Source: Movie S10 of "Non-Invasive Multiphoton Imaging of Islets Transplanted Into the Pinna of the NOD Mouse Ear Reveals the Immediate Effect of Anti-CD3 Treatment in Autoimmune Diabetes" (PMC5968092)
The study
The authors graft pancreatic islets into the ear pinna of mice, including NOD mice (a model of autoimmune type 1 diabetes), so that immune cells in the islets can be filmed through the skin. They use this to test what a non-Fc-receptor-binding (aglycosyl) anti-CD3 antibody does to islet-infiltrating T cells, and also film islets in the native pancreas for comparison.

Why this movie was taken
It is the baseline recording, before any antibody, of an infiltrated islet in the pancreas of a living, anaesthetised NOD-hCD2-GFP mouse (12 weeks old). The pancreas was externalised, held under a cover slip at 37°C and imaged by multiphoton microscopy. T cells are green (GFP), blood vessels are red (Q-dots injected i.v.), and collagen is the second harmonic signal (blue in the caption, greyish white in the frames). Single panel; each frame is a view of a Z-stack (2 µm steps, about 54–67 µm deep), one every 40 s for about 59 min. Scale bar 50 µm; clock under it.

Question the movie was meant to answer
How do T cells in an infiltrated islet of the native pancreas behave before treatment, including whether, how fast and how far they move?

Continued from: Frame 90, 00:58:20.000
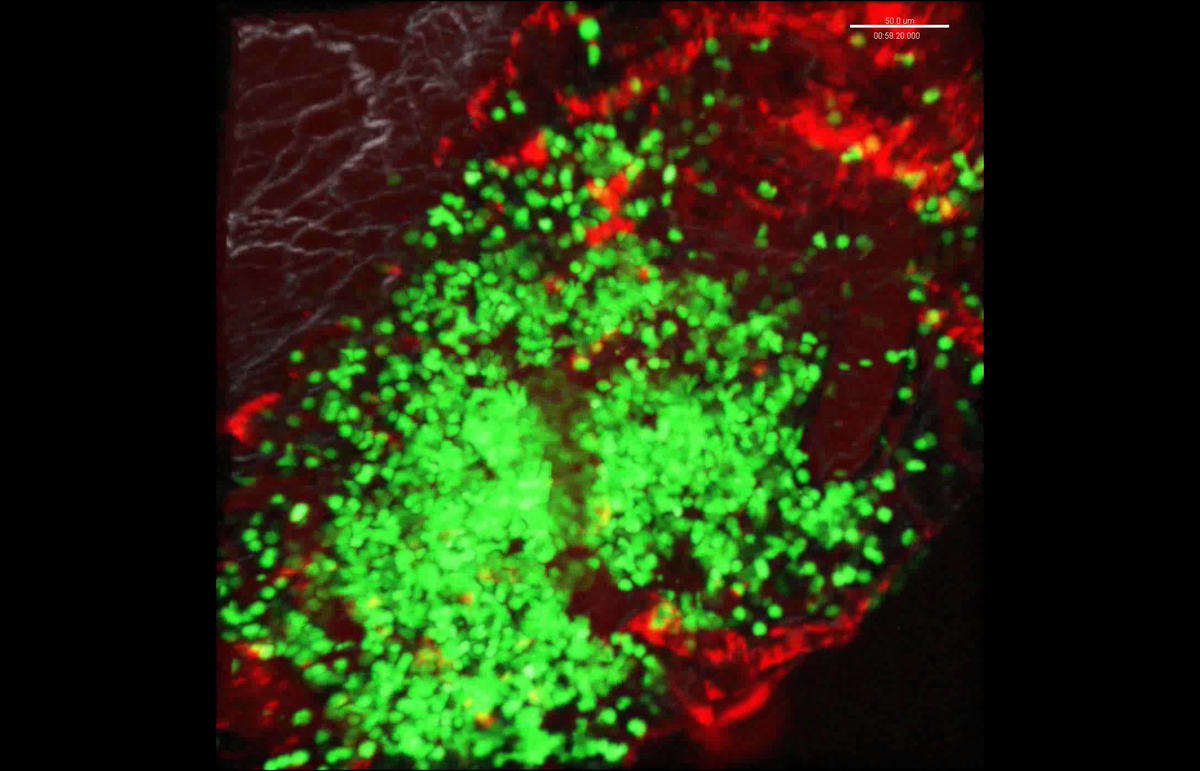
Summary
In NOD mice, autoreactive T cells leave the blood and accumulate in and around islets. This 12-week islet already holds a dense infiltrate around a central vessel at 00:00. Through 59:20 the infiltrate keeps its overall form while the tissue drifts 13–19 µm. Once drift is removed, most T cells that can be followed keep their places, probably through antigen contacts, adhesion or packing, none of which is visible.

Movement grows during the hour. In the first 8 minutes almost everything is still. From about 20 minutes, T cells in the sparse cap around the narrow vessel, then at the borders and beyond the wide vessel, increasingly stretch and crawl; the core changes least. The clearest crawler enters at 36:40, passes across the wide vessel's outline and leaves past a stationary pair by 54:00.

GFP-positive cells keep changing in the wide vessel, so blood still flows. Some bright cells lodge nearby for minutes to tens of minutes, but no wall crossing is seen.

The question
Partly answered. Roughly two thirds to three quarters of resolvable cells can be followed for any 8 minutes, with a median net displacement near 1 µm. About 160 can be followed for the whole hour; their median is about 3 µm, and nearly all stay within a cell diameter. This favours still cells, because movers are lost more easily.

A minority moves 15–50 µm. One T cell goes out and back along the same 25 µm at about 5 µm/min (08:00–13:20 and 26:40–31:20). The vessel-crossing cell varies from near rest to 9–10 µm/min. Bright edge and margin cells travel at 3.5–5 µm/min (28:40–42:00, 45:20–55:20 and 55:20–59:20).

Projection hides movement in depth, and packed cells can be confused. The movie cannot give a reliable motile fraction or show why most cells stay.

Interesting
1. Two kinds of mover may be present. The edge gliders, lodged cells and late margin mover shine unusually strongly in the collagen channel relative to GFP, as do cells inside the vessel lumen; the vessel-crossing cell resembles its stationary neighbours. The first kind could be blood-borne leukocytes in unseen capillaries, perhaps autofluorescent rather than T cells. Two of them reach the same fork and take different arms. Confidence is good for the difference, moderate for the cause. Spectral imaging and an endothelial label would test this.

2. An elongated bright cell appears beside a large round one at 04:00, abruptly and in line with a thin Q-dot strand, then stays to the end and reorients between about 23 and 27 minutes. It could be a lasting T-cell contact or a cell lodged in a capillary; the abrupt arrival favours lodging. The persistence is fairly sure, the contact uncertain. A dendritic-cell or calcium reporter would help.

3. The baseline is not steady. Cells change more per 8 minutes at the end than at the start, and what appears to be the same islet, filmed after anti-CD3 (Movie S11), starts near the level at which this recording ends. Before–after comparisons should allow for this. Warming, surgical inflammation or slow depth drift could contribute; image sharpness stays constant. Confidence is good for the rise, low for its cause. A long recording with isotype antibody would test it.

4. Q-dot signal in the flowing wide vessel falls by about 40% over the hour, as expected for clearance. One arm of the narrow vessel fades faster, from about 28 minutes, while marginal patches barely fade. Retained dots in phagocytes or endothelium could explain the patches, and depth drift or lost perfusion the arm. Reinjecting tracer would separate these.

